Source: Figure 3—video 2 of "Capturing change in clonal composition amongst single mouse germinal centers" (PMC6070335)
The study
The authors implant a titanium window over the inguinal lymph node of living mice and image the same node repeatedly by multiphoton microscopy, to follow B cells and germinal centers (GCs) in individual animals.

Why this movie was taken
It belongs to the experiments on GC initiation. B1-8hi CFP B cells were transferred into CCL19-Cre EYFP mice, which were then immunized with NP-CGG; here the follicular dendritic cells (FDCs) were also labelled with PE immune complexes. Blue: CFP+ B1-8hi B cells, and also collagen second-harmonic signal (same colour). Green: YFP+ fibroblastic reticular cells. Red: PE-labelled FDCs. It is a single tilted 3D view of a GC, with an axis marker at lower left (X green, Y red, Z blue) and a clock at upper right running from 00:00:00 to 00:59:02. The caption gives 15 s per frame, but many of the file's frames are repeats, so the true interval is uncertain. No scale bar; the day after immunization is not stated for this movie.

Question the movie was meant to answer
Where are the CFP+ B cells relative to the labelled FDCs and YFP+ cells, and how, if at all, do they move or change in number over about an hour?

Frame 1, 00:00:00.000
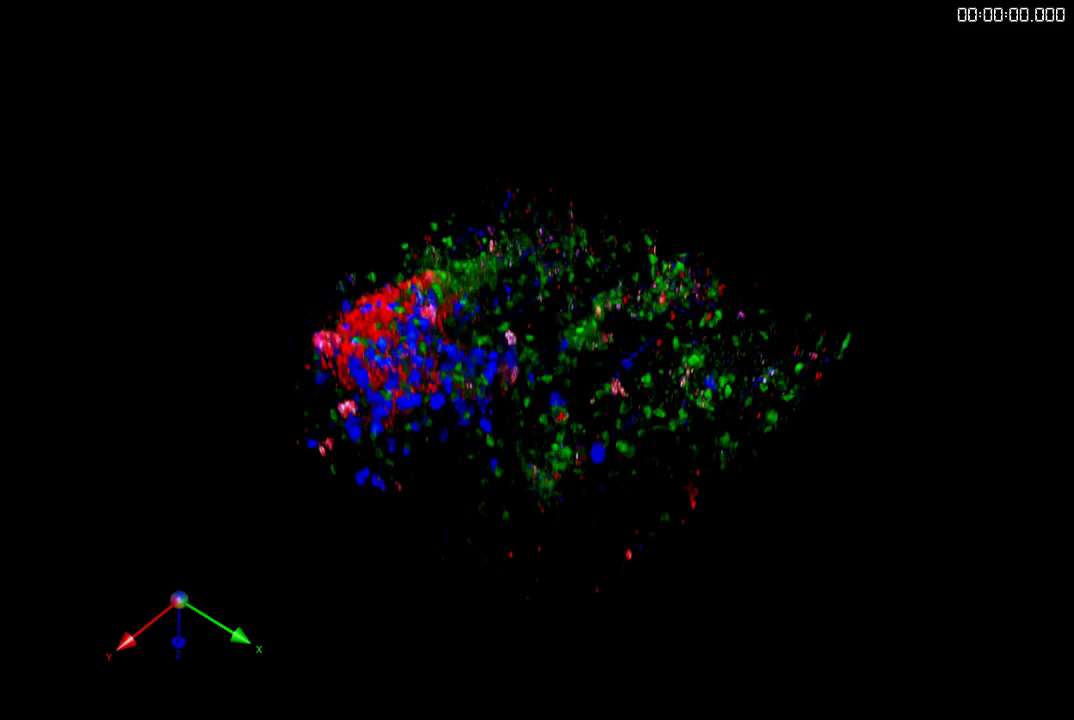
A B cell response is organised here around a follicular dendritic cell (FDC) network in the lymph node. From other work, FDCs hold immune complexes on complement and Fc receptors, display antigen to B cells and secrete CXCL13, which keeps B cells in the follicle. Fibroblastic reticular cells, marked by CCL19-Cre YFP, build the T zone scaffold and guide lymphocytes with CCL19 and CCL21. The transferred B1-8hi cells carry a high-affinity receptor for NP, so NP-CGG should recruit them into germinal centers, where B cells cycle between an FDC-rich light zone and a proliferative dark zone. The movie asks whether they move or change in number over an hour.

At the start, the FDCs form one compact, PE-loaded network, and the CFP+ cells are already gathered there, some among the FDC processes and many packed along one flank, with a few scattered beyond. That offset could reflect a dark zone beside a light zone, but the day is unstated and no zone marker is present. YFP+ structures lie mostly outside the network, as scattered bodies and a few denser patches. Bodies bright in several channels are probably autofluorescent macrophages, some perhaps holding PE. Collagen shares the CFP channel, so thin strands there may not be cells.

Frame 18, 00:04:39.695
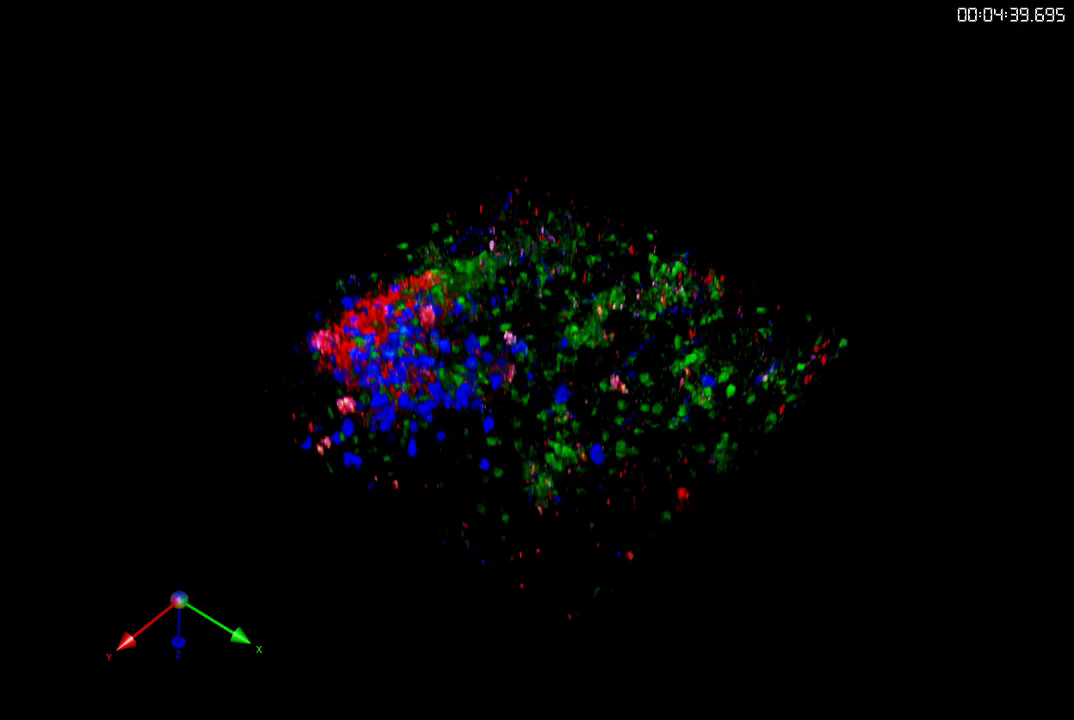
The CFP+ B cells are motile within a scaffold that largely stays put. Over nearly five minutes, the cells along the FDC flank change their arrangement, and outlying cells beyond that flank shift or drop from view, while the cluster as a whole remains beside the network. The FDC outline, the denser YFP+ patches and the multi-channel bodies hold position, so tissue drift cannot explain this. In other intravital studies, GC B cells crawl several micrometres per minute, using actin-driven motility to sample FDC-held antigen while chemokines keep them local. That probably applies here too.

One large CFP+ body near a YFP+ patch barely moves, so not every CFP+ object is migrating. Less PE shows through the B cell side of the network, probably because CFP+ cells now overlie it or PE has bleached; FDC retraction is less likely this fast. No clear gain or loss of B cells can be judged from this crowded projection.

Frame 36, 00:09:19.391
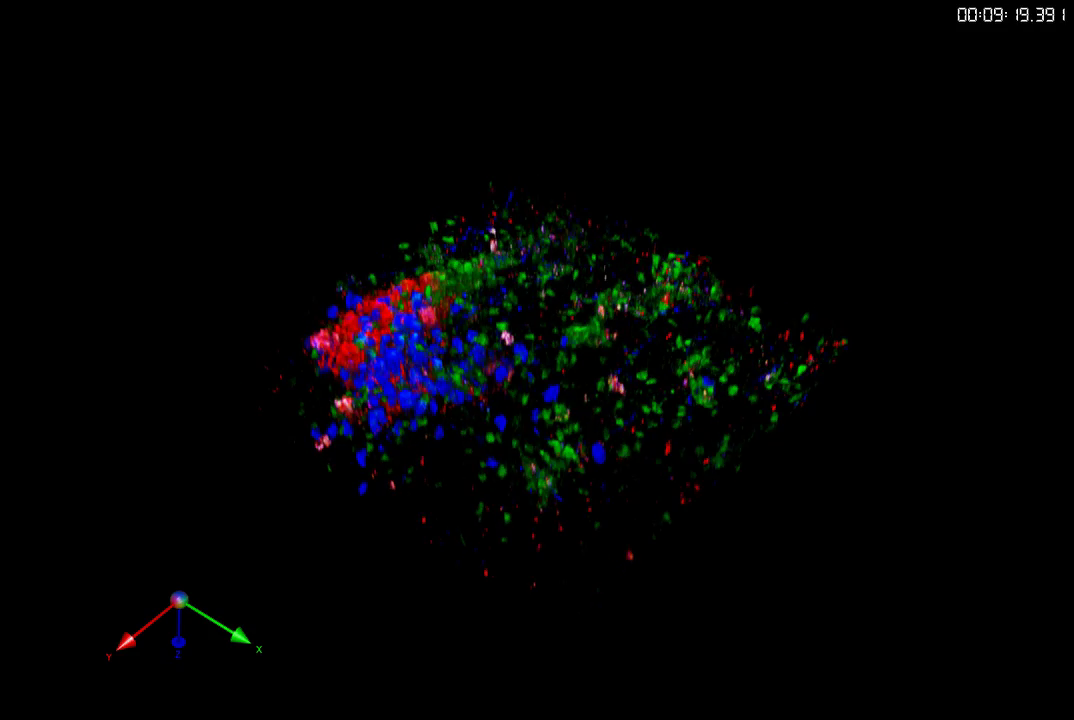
The CFP+ B cells keep reshuffling but stay in the follicle: over these four to five minutes their traffic is mostly local, with no wholesale departure from the FDCs. CFP+ cells now form a more continuous mass over the middle of the FDC network, while the fringe on its open flank changes occupants and looks thinner. A few cells beyond that fringe appear or shift, then pause for minutes. This fits the stop-and-go crawling described for B cells on stromal networks elsewhere, probably with CXCL13 and antigen contacts limiting net displacement. A shift toward the FDCs is possible, but the tilted projection cannot separate it from cells moving in depth.

PE stays strong along the opposite flank of the network, so overlying B cells explain the earlier loss better than bleaching does. The large CFP+ body near the YFP+ patch still hardly moves, and the YFP+ patches hold position. No division is resolved, and no change in cell number can be established.

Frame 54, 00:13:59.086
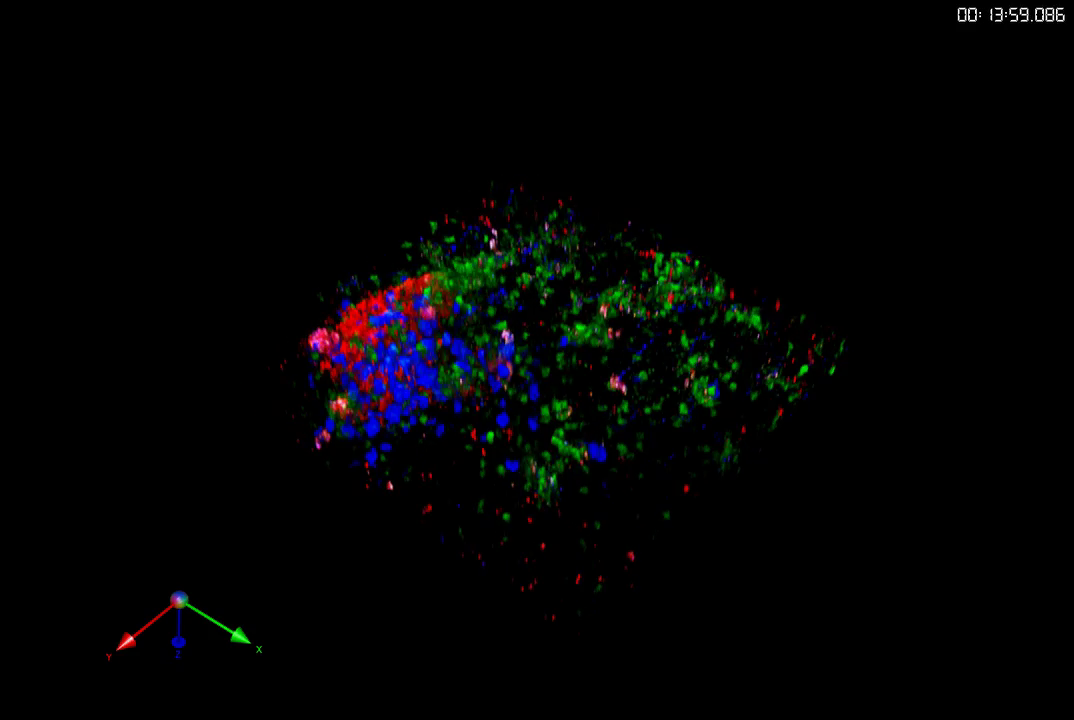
The CFP+ B cells continue to crawl individually, in differing directions, rather than moving as a stream. One cell beyond the cluster creeps steadily toward the FDCs, covering about a cell diameter in almost five minutes, while another slides a similar distance toward a YFP+ patch and a third nearby barely shifts. Such slow, uncoordinated paths fit local search with pauses better than a shared strong attractant gradient, though the tilted view hides movement in depth.

Several CFP+ cells that dotted the outer FDC flank are no longer visible there, leaving a cleaner PE-loaded rim, while the main B cell mass stays over the middle and opposite side of the network. They may have crawled deeper among the FDC processes, but departure from view is also possible. PE becoming more exposed as these cells clear supports the earlier overlap explanation. The YFP+ patches and large CFP+ body hold their places, and fewer cells remain along the sparse outer fringe, but neither division nor a true change in number is resolved.

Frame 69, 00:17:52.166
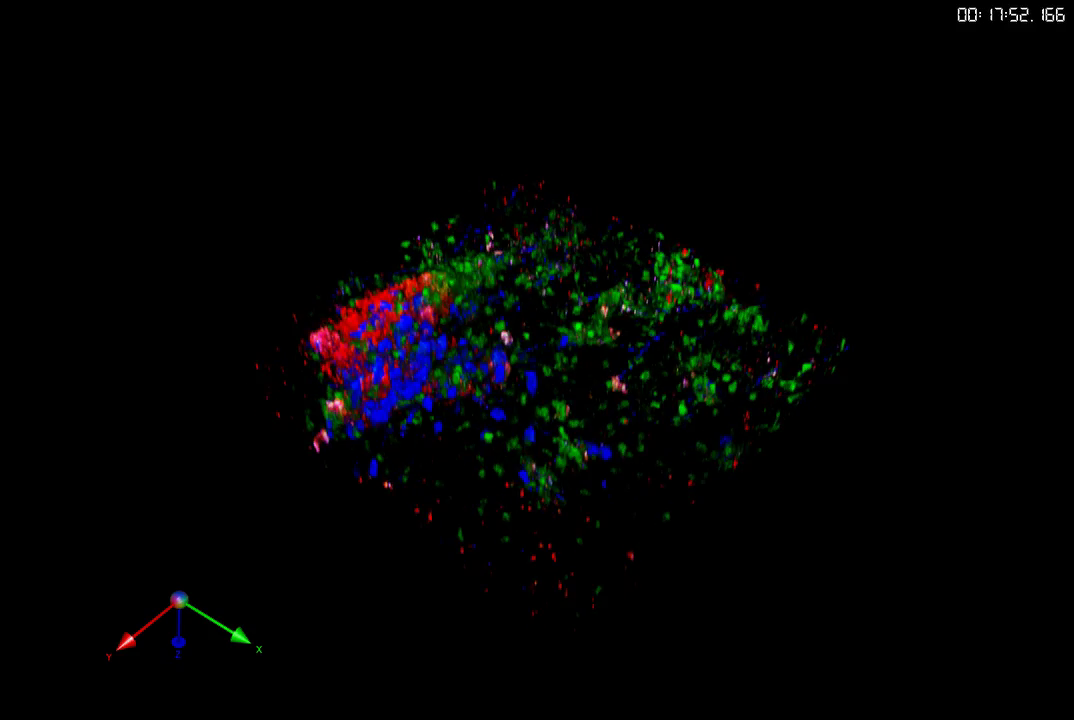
The CFP+ B cells go on patrolling one by one, and their paths now clearly include movement away from the FDCs as well as toward them. One cell just outside the cluster moves outward by about a cell diameter in the first two minutes or so, then stalls. Another creeps steadily outward, slightly more than a diameter, until it overlaps a YFP+ patch in this view. Two neighbours edge toward the FDCs. Such mixed directions weaken the idea of a net shift inward, and fit pauses and turns within a shared follicular environment.

Inside the cluster, CFP+ cells merge into a denser mass along its open side, while PE shows through gaps elsewhere, so the cells are probably redistributing over a stable FDC network.

The stationary CFP+ body by the YFP+ patch now looks elongated and two-lobed. It may be two touching cells or one changing shape; division is not demonstrated. No change in cell number is evident.

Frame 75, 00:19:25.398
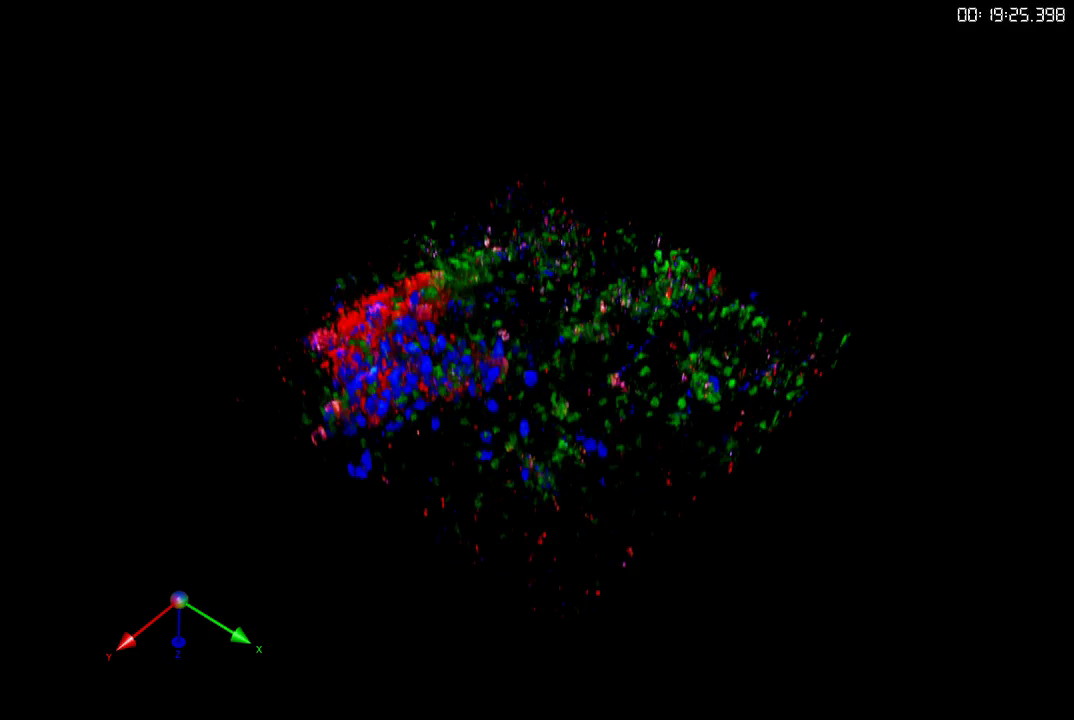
The CFP+ B cells keep exchanging neighbours while most outlying cells pause: over these 90 seconds several move no further than the surrounding tissue does. The clearest cell event is at the outer edge of the B cell side, where a lone CFP+ cell gains a companion within about 45 seconds, and the pair then looks joined and lobed. A cell crawling into view and making contact is more likely than division, because the newcomer first appears as a separate, smaller body.

YFP fades across the field by about a third, mostly in one step, while total CFP and PE change little. The same YFP+ bodies stay recognisable but fainter, so this is an imaging change rather than stromal cells leaving or losing reporter. Where one of them dims, the CFP+ cell already showing around its margin is uncovered; a second CFP+ cell beside it probably arrives from another depth.

The dense mass on the FDCs' open side resolves into rounded cells with PE between them, so B cells are packed among FDC processes, though the imaging change may contribute. The two-lobed body has a clearer notch, favouring two touching cells. New cells in view do not establish an increase in number.

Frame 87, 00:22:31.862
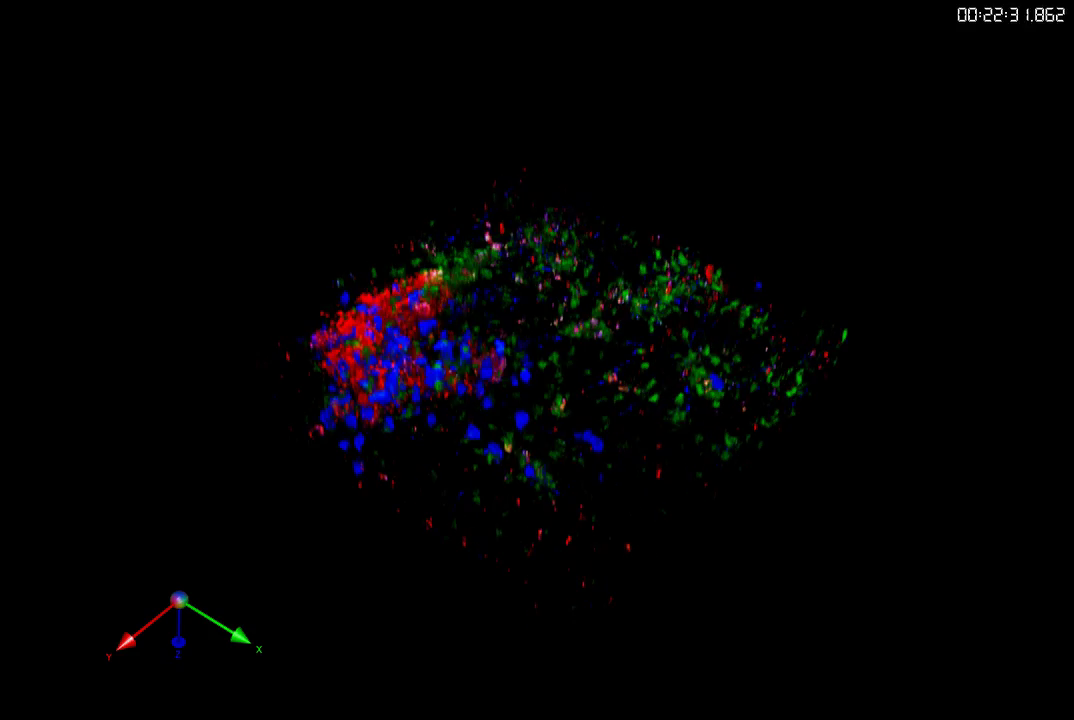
The CFP+ B cells make brief contacts and then part, as expected of motile cells sharing a crowded follicle. At the outer edge of the B cell side, the joined pair begins to come apart within about 45 seconds, and by 90 seconds three separate bodies are visible, the upper two slightly closer to the FDCs. This supports a transient encounter; the third cell was probably hidden in the clump, and no division is seen. The two cells beside the YFP+ body also diverge, one toward the cluster and one away, each by about half to one cell diameter.

Among the FDCs, the area covered by CFP and by PE stays almost the same, yet most of the spots that CFP covers are different after three minutes. The B cells are therefore mainly swapping places within the network rather than opening it up, and several now line or sit just beyond its outer rim. YFP goes on fading across the field by about another third, so the imaging change continues. The two-lobed body stays put but loses its notch, so whether it is one cell or two is again unresolved. Cell number remains undetermined.

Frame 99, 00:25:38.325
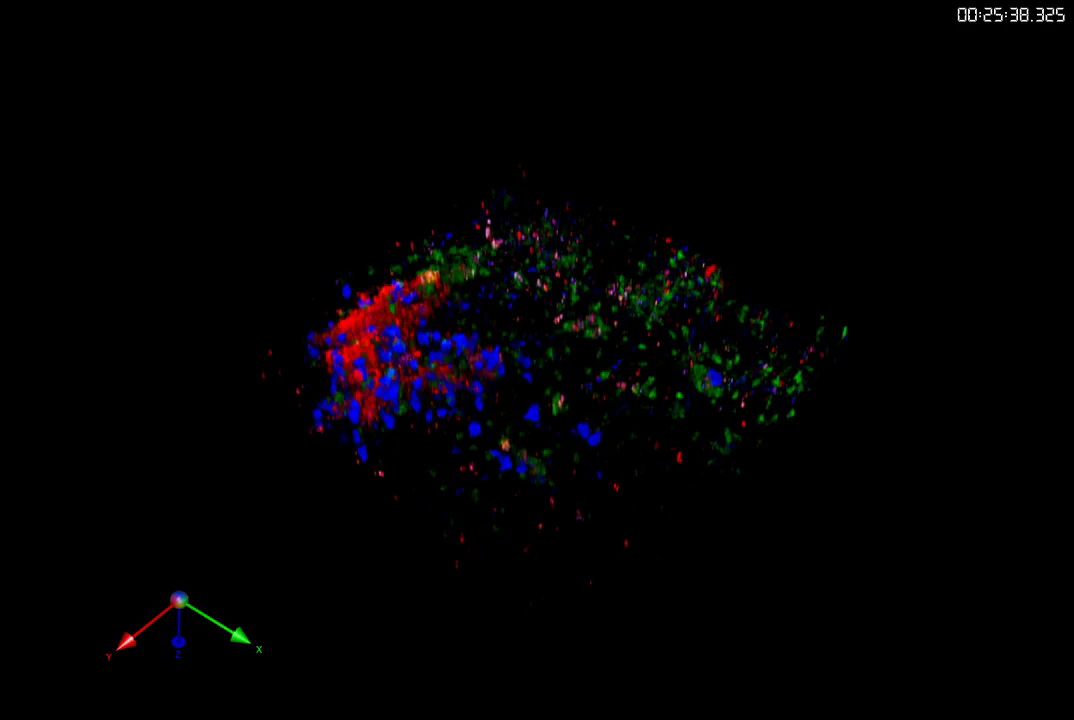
The CFP+ B cells outside the cluster are each in a different phase of stop-and-go crawling, so no single cue seems to dominate. One moves steadily away from the FDCs by about a cell diameter, while its neighbour hardly moves in the same three minutes. Beside the multi-channel body, another stretches out and slides about a diameter toward a CFP+ cell in a YFP+ patch, nearly closing their gap. Elongation along the path fits an actin-polarised, migrating cell. At the outer edge of the B cell side, the farthest cell moves back toward the FDCs and touches a neighbour again, so the earlier separation was not a departure.

Farther out, an elongated CFP+ body resolves into two lobes within about 90 seconds, probably two adjacent cells; division is not shown. Within the cluster less CFP is visible, and some of the places it leaves now show PE, so part of this is B cells shifting around the FDCs. Total PE does not rise, however, and YFP drops by over a third at the same time, so fading or a change in sampled depth probably explains much of the apparent thinning. Cell number remains undetermined.

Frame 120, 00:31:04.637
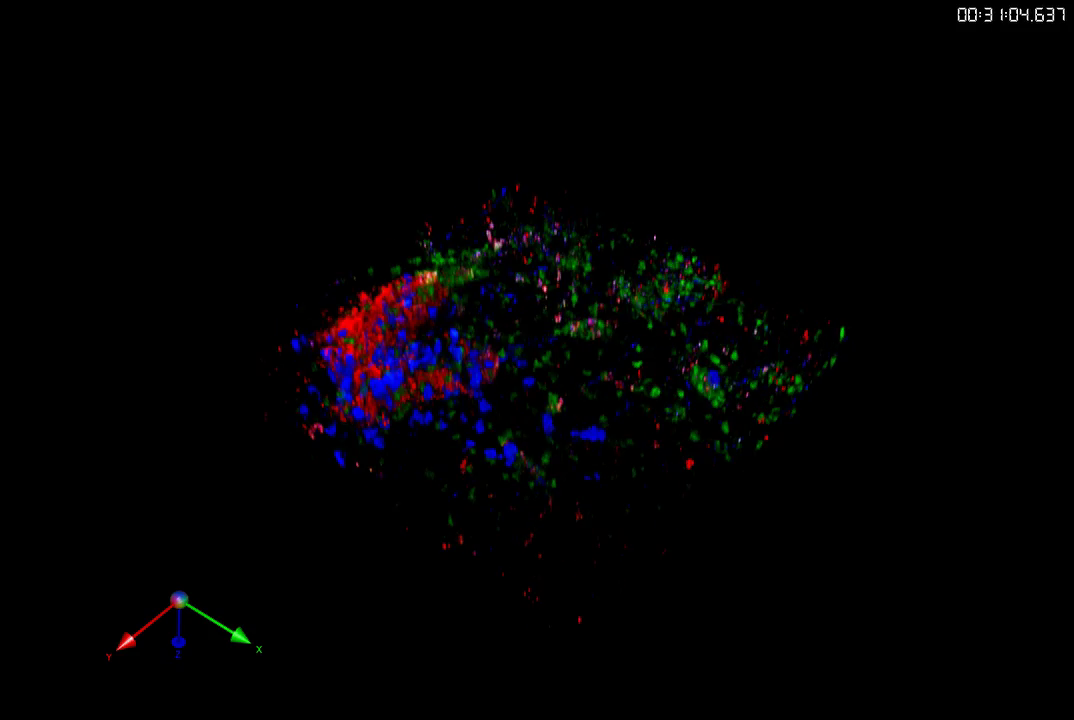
The CFP+ B cells continue to crawl in and around a stable FDC network. The cell just outside the cluster creeps away from the FDCs by a little over a cell diameter and ends elongated, consistent with polarised migration. Ahead of it, the two-lobed CFP+ body closes its notch within about two and a half minutes and ends as one stretched body. Two cells pressing together is likeliest, and the lobes' reunion gives no support to division. Beside the multi-channel body, the neighbours that were closing their gap make contact and form a compact clump.

Along the outer fringe, an elongated CFP+ group gives way to separate rounded cells, probably by local crawling. CFP over the network thins until about 29 minutes and then recovers by more than a quarter within some two minutes, when a denser clump appears over the middle of the FDCs. YFP dips and brightens again at just the same moments. Stromal reporter cannot rise that fast across the whole field, so both recoveries probably reflect optics or depth, and the denser clump may be largely cells coming back into view. The rebound also rules out bleaching as the only cause of the earlier YFP fading. Cell number remains undetermined.

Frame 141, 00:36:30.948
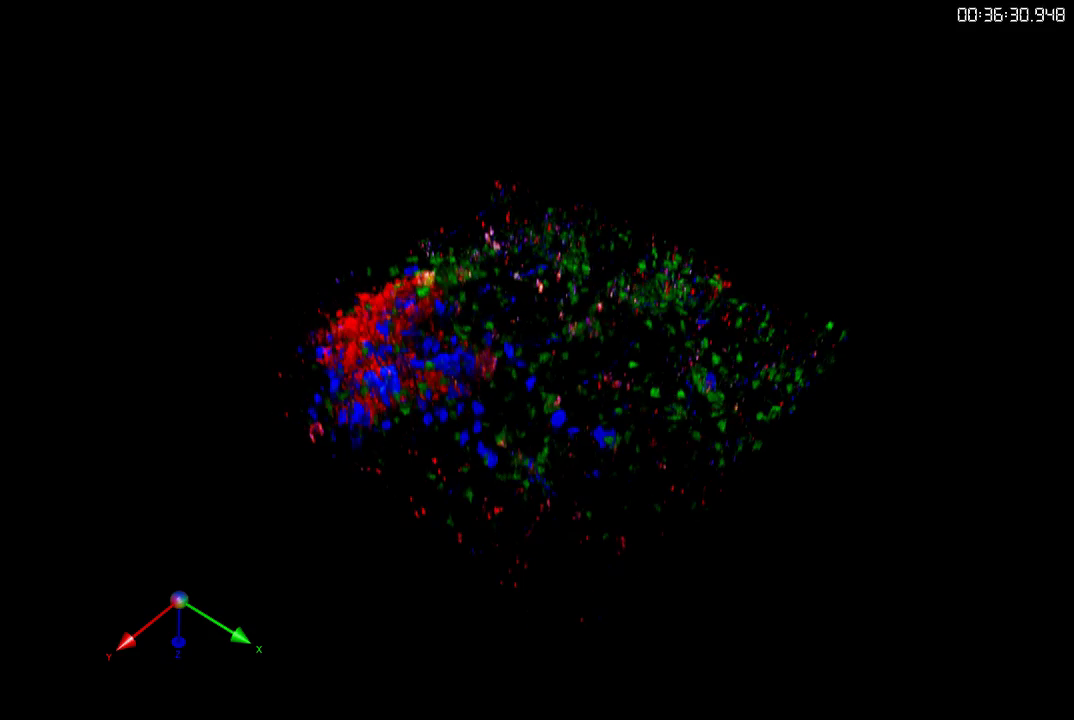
The CFP+ B cells go on with their stop-and-go crawling, and some contacts made earlier loosen. The outlying cell creeping away from the FDCs advances by nearly a cell diameter, mostly over the first two and a half minutes, then rounds up and stalls, as expected when a migrating cell loses its polarised shape. Ahead of it, the stretched CFP+ body slides outward by a similar distance, while a small CFP+ piece on its inner side stays behind and comes apart from it. This separation favours two bodies that had been touching over one dividing.

Beside the multi-channel body, the larger member of the clump stays with its partner for about three minutes, then crawls along the open flank toward the place the smaller one had held, covering about its own diameter in two and a half minutes. It therefore remains visible; the smaller partner is now an elongated cell on its FDC side.

Around the FDCs, separate cells along the outer fringe become sparse while CFP+ cells bunch at the rim and form a band toward the network's inner end. This is probably local crawling around the PE-loaded scaffold, though visible CFP also falls by about a sixth, so some cells may have gone out of view. Cell number remains undetermined.

